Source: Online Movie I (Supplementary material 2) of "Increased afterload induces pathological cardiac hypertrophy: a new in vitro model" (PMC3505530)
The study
The authors cast ventricular heart cells from newborn rats in fibrin between two elastic hollow silicone posts, making strips of engineered heart tissue (EHT). They stiffen the posts with metal braces, or add endothelin-1 or phenylephrine, and compare these EHTs with untreated ones.

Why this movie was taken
It illustrates how EHTs are filmed and analysed by software. The text cites it for EHTs kept 8 days in serum-free medium with the thyroid hormone T3, and for the control pattern of activity; the exact treatment of this EHT is not stated. Top: greyscale view of one EHT held between two posts, with no fluorescent marker; scale bar 1 mm. Bottom: a graph drawn by the software, force (mN, 0 to 0.50) against time (0 to 20 s). Force is calculated from bending of the posts.

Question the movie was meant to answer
Does the EHT move under these conditions, and what are the timing and force of any movement over the recording?

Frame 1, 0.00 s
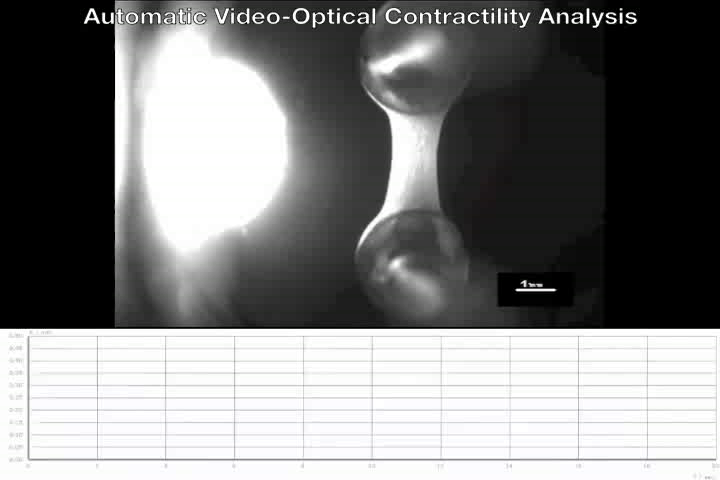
The engineered heart tissue is a strip of newborn rat ventricular cells, cardiomyocytes mixed with fibroblasts and other non-muscle cells, which have remodelled a fibrin gel into living muscle anchored around two flexible silicone posts. In such tissues, pacemaker-like activity in some myocytes normally starts an action potential that spreads through gap junctions. Calcium enters through L-type channels and triggers further release from the sarcoplasmic reticulum, and the sarcomeres shorten almost together. Calcium reuptake then lets the muscle relax, while the bent posts spring back and re-stretch it, so each beat works against an elastic load, somewhat like a ventricle against its afterload. Post bending therefore reports force, and the recording asks whether this strip beats, how regularly and how strongly.

At this moment the strip is intact and firmly attached, with its ends wrapping the post heads and a waist of roughly 1.2 mm between them. That narrowed, smooth-edged shape suggests that the cells have compacted the matrix and aligned it along the axis between the posts, although individual cells are not resolved. The force graph is still empty, and one frame gives no resting length for comparison, so I cannot yet say whether the muscle is relaxed or contracting.

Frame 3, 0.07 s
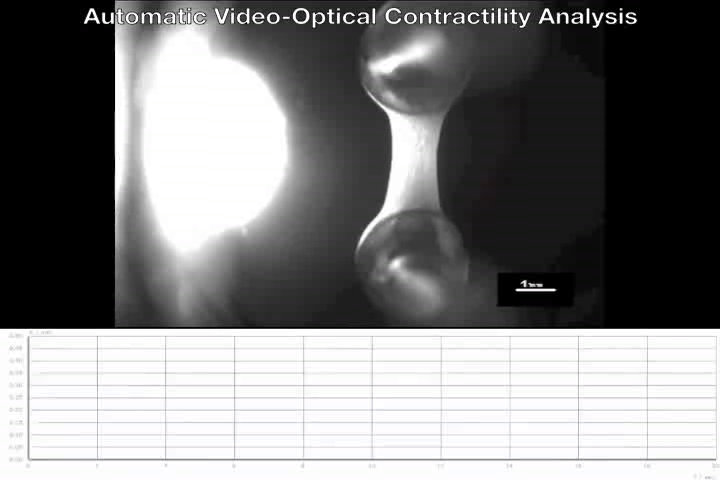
The engineered heart muscle does not visibly shorten or lengthen over these 0.07 s: both post heads keep their spacing, the waist keeps its width, and no force trace has been drawn yet. In rat EHTs a twitch typically rises to its peak and falls again within a few tenths of a second, so a strip caught in mid-contraction or mid-relaxation should have moved the posts noticeably by now. The stillness therefore favours a resting interval, with cytosolic calcium probably low and few cross-bridges cycling, although a frozen opening of the video could look the same.

Rest need not mean slack. The strip stays drawn straight between the posts, probably holding a steady tension from the compacted matrix, the non-muscle cells and passive myocyte elasticity. This interval is too short to tell a pause between beats from a quiescent tissue.

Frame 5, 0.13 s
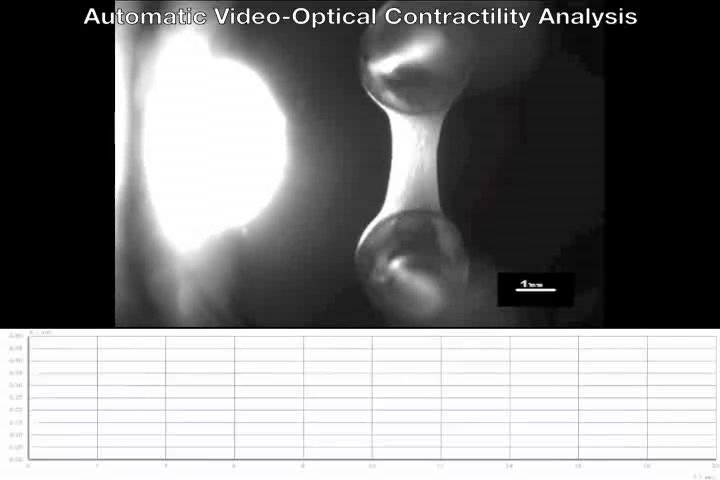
The engineered heart muscle still has not twitched: both post heads keep their spacing and the waist keeps its width through 0.13 s, and the force graph remains blank. That quiet spell is about twice the rise of a typical rat EHT twitch (67 ms from 20% of force to peak, PMC4160570), so a contraction under way since the start should have bent the posts visibly by now. A resting strip, with its myocytes between action potentials, remains the best reading, though a held opening image is not excluded.

The pause says little yet about rhythm. Rat EHTs can beat in fast bursts separated by tens of seconds of silence (PMC4160570), so the stillness fits an ordinary diastolic interval within a burst, a long pause between bursts or a silent tissue. Only a later inward movement of the posts, or continued stillness over seconds, can separate these.

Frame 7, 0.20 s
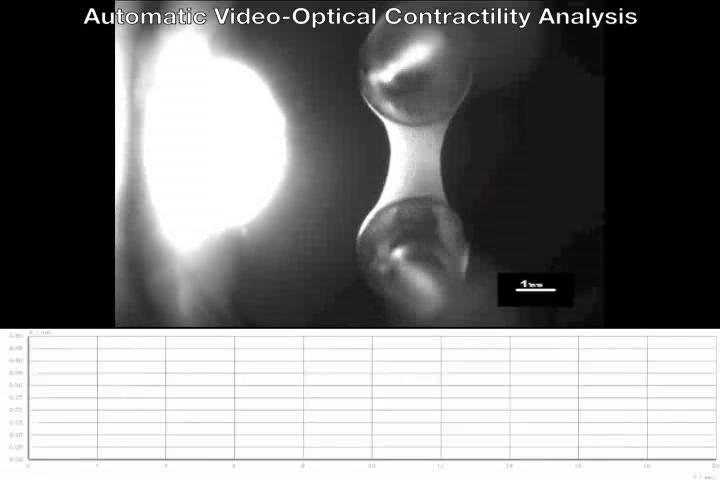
The heart muscle is now contracting, which rules out a silent tissue. Both post heads have moved inward by about 0.3 mm, cutting the free span between them from roughly 2.4 to 1.8 mm, while the waist has widened by about a tenth, as expected when muscle of nearly constant volume shortens. Nearly equal movement at both ends suggests that myocytes along the strip are pulling together, probably after a gap-junction-coupled action potential released calcium and engaged cross-bridges. The contraction is storing elastic energy in the posts, which should help re-lengthen the muscle later.

The strip was still at 0.17 s, so the shortening appears within about 0.03 s. That is fast for a rise that takes about 0.07 s from a fifth of force to peak in rat EHTs (PMC4160570), so held or skipped video frames may be compressing it, and the earlier pause may not be a true diastolic interval. The force graph is still blank, and whether this is peak contraction is unknown.

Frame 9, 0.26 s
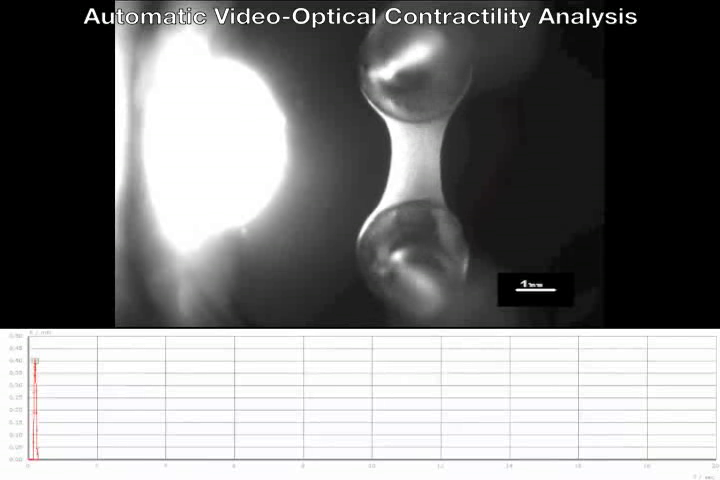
The heart muscle has passed its strongest visible shortening and is starting to relax. The strip held its shortened length through 0.23 s, then both posts moved apart, widening the free span from roughly 1.8 to 1.9 mm, about a quarter of the distance lost. Its waist has barely thinned. Re-lengthening at both ends suggests that cross-bridge force is now falling below the posts' elastic recoil, probably as SERCA returns calcium to the sarcoplasmic reticulum and the sodium-calcium exchanger expels some. The brief hold could be the top of the twitch or a repeated video frame.

The first force trace rises to about 0.40 mN near 0.2 s and falls almost to zero before 0.3 s, a single brief twitch. The strip is still clearly shortened, so the graph probably runs slightly ahead of the picture. Zero should mean no force above the resting level, not a slack tissue.

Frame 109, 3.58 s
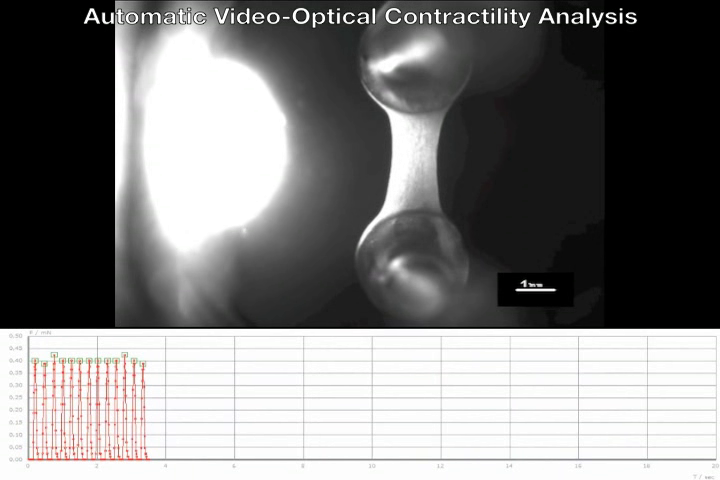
The heart muscle has settled into a fast, regular train of beats. The force trace shows 13 twitches, the first near 0.2 s and the last near 3.3 s, roughly 0.26 s apart (about 230 per minute), all peaking at 0.38 to 0.43 mN. Such even spacing suggests one dominant pacemaker site captures the whole strip each time, though external pacing would look similar. Rat EHTs stimulated with epinephrine beat a little faster still, at 4.4 to 4.6 per second within spontaneous bursts (PMC4160570), so this rate needs no pacing to explain it.

Peak force neither climbs nor fades, so calcium release and sarcoplasmic reticulum refilling are probably balanced from beat to beat. Force returns to baseline between twitches, and the strip is now back at its opening free span of about 2.4 mm, so diastolic tension has not visibly built up. Such quick relaxation implies brisk calcium removal; thyroid hormone is known to raise SERCA and fast myosin, but this strip's treatment is unstated.

The graph updates in jumps and can lag as well as lead the picture. Whether this train is continuous or a burst remains open.

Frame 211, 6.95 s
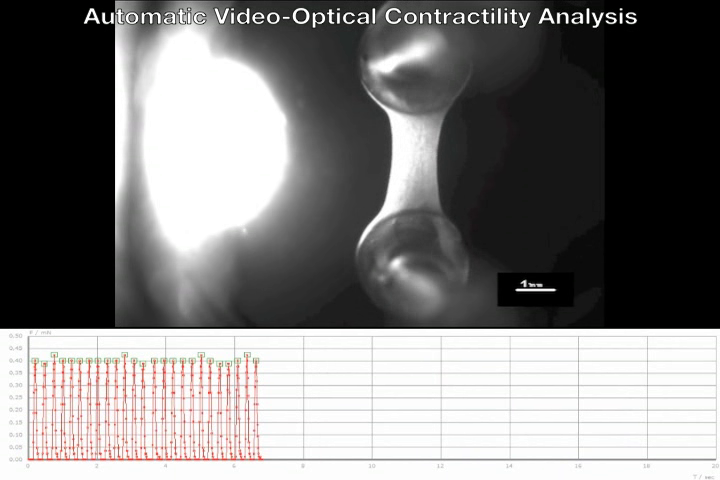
The heart muscle keeps beating without a rest period, so the activity looks sustained through nearly 7 s. The posts show 13 more contractions, 26 in all, the newest not yet drawn on the lagging graph. They are still about 0.27 s apart, and drawn peaks stay at 0.38 to 0.43 mN with no trend, which argues against fatigue or calcium overload so far. The small peak differences fall into a few steps, so they may reflect tracking resolution rather than varying calcium release.

One interval, near 3.3 to 3.65 s, is longer, about 0.33 s, and the next beat is no stronger. Post movement and force trace both show the delay, so it is not just the graph updating in jumps; the pacemaker cells probably fired slightly late.

The latest beat shortens the free span from about 2.4 to 1.8 mm, matching the first. The muscle contracts over roughly 0.06 s, re-lengthens almost as fast and rests for about 0.1 s between beats. That leaves time for calcium removal and supports the suspicion that skipped frames compressed the first rise.

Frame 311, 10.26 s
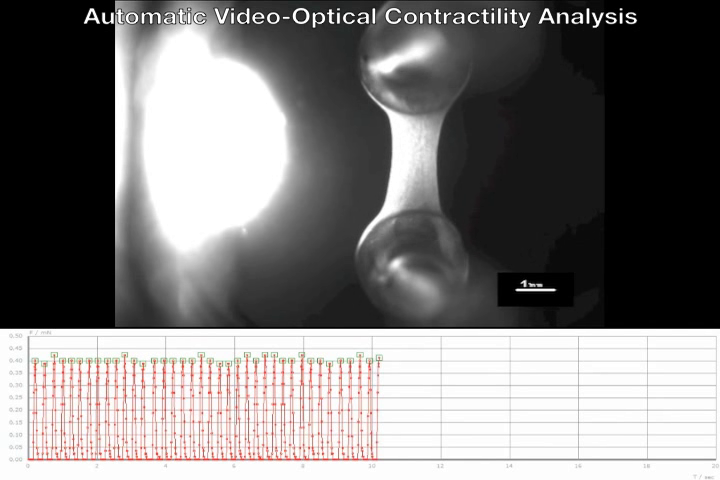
The heart muscle has kept up the same cycle past 10 s, with neither fatigue nor a rest period. Twelve more twitches bring the total to 38, about 0.27 s apart and reaching 0.39 to 0.43 mN before returning to baseline. The same resting span and waist suggest no build-up of diastolic tension, so calcium removal probably still keeps pace with release.

Another interval, near 8.7 to 9.0 s, is longer (about 0.32 s), in both the posts and the force trace. It is too short for a skipped beat, so a slightly delayed pacemaker discharge is likelier than failed conduction. The next beat is no stronger, as would be expected if calcium stores were already well refilled.

Within the latest beat, the strip shortens by about a quarter in about 0.06 s. It regains just over a quarter of that in the first 0.03 s, then most of the rest in the next 0.03 s, probably as cross-bridges detach and the bent posts re-stretch the muscle.

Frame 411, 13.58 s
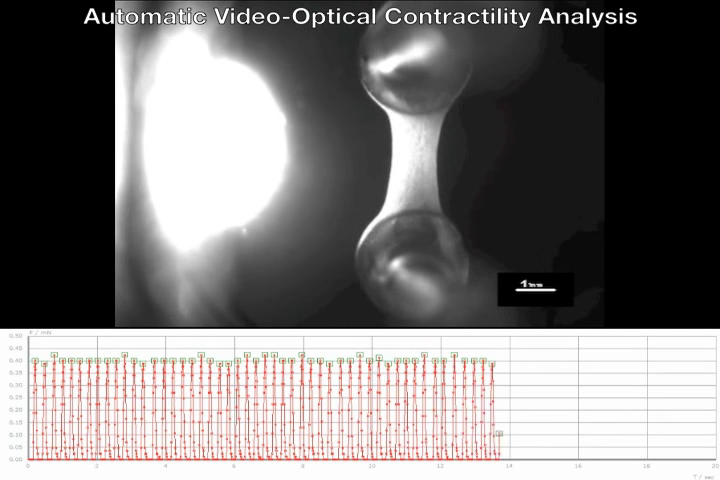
The heart muscle sustains the same beat into a fourteenth second, with no rest period or sign of fatigue. Twelve more full twitches bring the total to 50, on average still about 0.27 s apart and peaking at 0.38 to 0.43 mN. Averaged over the whole record, the rate is about 220 per minute, slightly below my first estimate. The rhythm is not perfectly even: two intervals, ending near 11.8 and 12.3 s, stretch to about 0.31 s, while most others lie near 0.25 to 0.27 s. Every excitation still produces a full twitch, so the firing time of the pacemaker seems to waver while conduction and contraction hold. A waver of this kind is unlike fixed-rate external pacing and favours spontaneous firing.

The peak marked at only 0.10 mN, near 13.7 s, is probably not a weak or premature beat. It lies ahead of the picture and just before the next twitch is due, so the software has probably labelled the start of an unfinished rise. Completion of that twitch would confirm this.

The latest contraction again shortens the strip by about a quarter in roughly 0.06 s, and the strip then returns to its earlier resting length. Contractile force and relaxation therefore both appear preserved, which fits calcium release and removal staying in balance.

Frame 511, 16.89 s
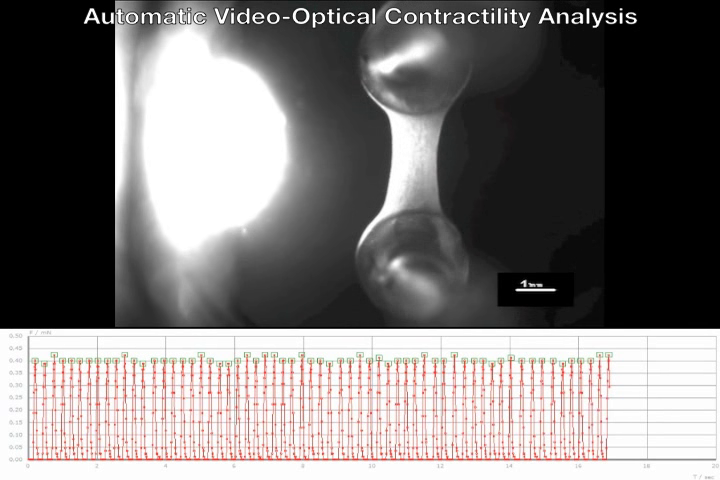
The heart muscle beats on into a seventeenth second, still without a rest period or loss of force. The uncertain 0.10 mN peak has been replaced by a full twitch, which confirms that it was an unfinished rise rather than a weak or premature beat. Twelve more twitches bring the total to 62, all near 0.39 to 0.43 mN. The last two reach 0.43 mN on the graph, but the posts move no further than before, so they do not show rising contractility.

The rhythm slowed briefly and then recovered. From about 14.0 to 15.5 s the intervals averaged 0.30 s, the longest about 0.32 s, and by 16 to 16.8 s they were back to 0.25 to 0.28 s. A transient dip of this kind, rather than a steady drift, argues against cooling or fatigue and against fixed-rate external pacing. The pacemaker cells probably fired a little late for several beats, or excitation briefly took a slower path; beat size did not change, so contraction itself was unaffected.

In the latest beat, the strip shortens by nearly a quarter, then regains most of its length within about 0.03 s. It returns to the same resting span, so calcium removal and post recoil still reset the muscle between beats.

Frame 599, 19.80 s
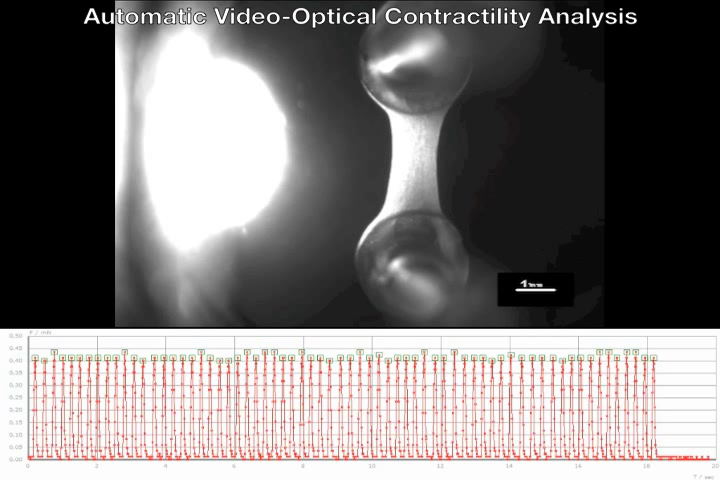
The heart muscle has stopped beating. After 16.9 s it made five more twitches, 67 in all, the last near 18.1 s. Force then stayed at baseline for about 1.6 s, some six normal beat intervals, and the strip now lies still at its resting length. The train was therefore a long burst, not the continuous activity I suggested earlier.

The last beats still reached 0.40 to 0.43 mN, 0.25 to 0.28 s apart, so the stop looks like lost excitation, not failing contraction. Rat EHTs given epinephrine beat in bursts of 8 to 10 s at 4.4 to 4.6 per second, with silent periods of 30 to 40 s (PMC4160570); this strip shows the same kind of on-off pattern with a longer, slower burst. Sodium loaded during rapid firing may have driven the Na/K pump and hyperpolarised the pacemaker cells, but the end of a re-entrant circuit or conduction block could look the same. Pacing switched off is less likely, because the intervals wavered between about 0.24 and 0.33 s.

The free span creeps out by roughly 0.01 mm in the first half second or so of silence, about 2% of a beat's shortening. This may be a last trace of relaxation, but it is near tracking resolution. From 19.67 s the software moves its zero by about one tracking step (0.01 mN). Whether beating resumes is not shown.

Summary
Newborn rat heart cells in this engineered heart tissue work as a small auxotonic muscle. An action potential normally spreads through gap junctions and releases calcium, the sarcomeres shorten and bend both posts, and calcium removal plus post recoil re-lengthen the strip. Excitation and calcium were not imaged here; the movie shows only the mechanics.

The strip was at rest for the first 0.17 s, with a free span of about 2.4 mm. At 0.20 s it shortened to about 1.8 mm as both posts moved inward and the waist widened. It made 67 twitches until 18.1 s, on average 0.27 s apart (about 220 per minute), with peaks of 0.38 to 0.43 mN. The rhythm wavered, with intervals of about 0.24 to 0.33 s and a brief slowing from 14.0 to 15.5 s that recovered, but twitch size did not. Force fell to near baseline after every beat, so the muscle relaxed almost fully even at this rate. Neither fatigue nor growing diastolic tension appeared. Beating then stopped abruptly, and the strip lay still through 19.80 s. Lost excitation is likelier than failing contraction, because the last beats were full-sized.

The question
The tissue does move. It contracts rhythmically along the axis between the posts for about 18 s, followed by at least 1.6 s of rest. The opening rest is shorter than one beat interval, so the burst may have begun before the recording. Each beat shortens the free span by about a quarter in roughly 0.06 s, re-lengthens almost as fast and develops about 0.4 mN. The frames at 0.00 and 0.20 s show rest and contraction, and those at 3.58, 13.58 and 19.80 s show the train and its stop; the post movement and the force trace agree on both. The wide post movement resembles the control strip in the paper's other movie, not the afterload-enhanced strip beside it, whose posts barely move. The movie answers timing and force clearly for this strip. It cannot show whether bursts recur or what treatment this strip had. The uneven intervals make fixed-rate pacing unlikely, so beating was probably spontaneous.

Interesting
1. The burst ended without slowing or weakening in its last beats. Rat EHTs given epinephrine show bursts of 8 to 10 s at 4.4 to 4.6 per second, with 30 to 40 s of silence between them (PMC4160570), so this looks like a longer, slower version. Overdrive suppression through Na/K pump activity, or the end of triggered activity or re-entry, could explain the stop. The abrupt stop is certain; its cause is not. Voltage and calcium mapping across the stop, with low-dose ouabain or pacemaker-current block, would separate them.

2. Some intervals lengthened to 0.31 to 0.33 s (near 3.5, 9, 11.6, 12.2 and 14 s), yet the next beats were no stronger, and across the burst twitch size did not follow the preceding interval. Calcium release may already recover fully within about 0.27 s. Post movement and the graph's own time axis show the same delays, so playback alone is an unlikely cause, but the range of intervals is narrow. Paced pauses with calcium imaging and caffeine release would test it.

3. The muscle seems to re-lengthen by about 0.01 mm over roughly half a second after the last beat, about 2% of a beat's shortening. Some cross-bridges may stay engaged between fast beats. The force trace does not settle it, since it also touches its lowest level between many beats. Confidence is low, because the change is near tracking resolution and video compression could mimic it. Slower pacing or a myosin inhibitor, with finer post tracking, would test it.

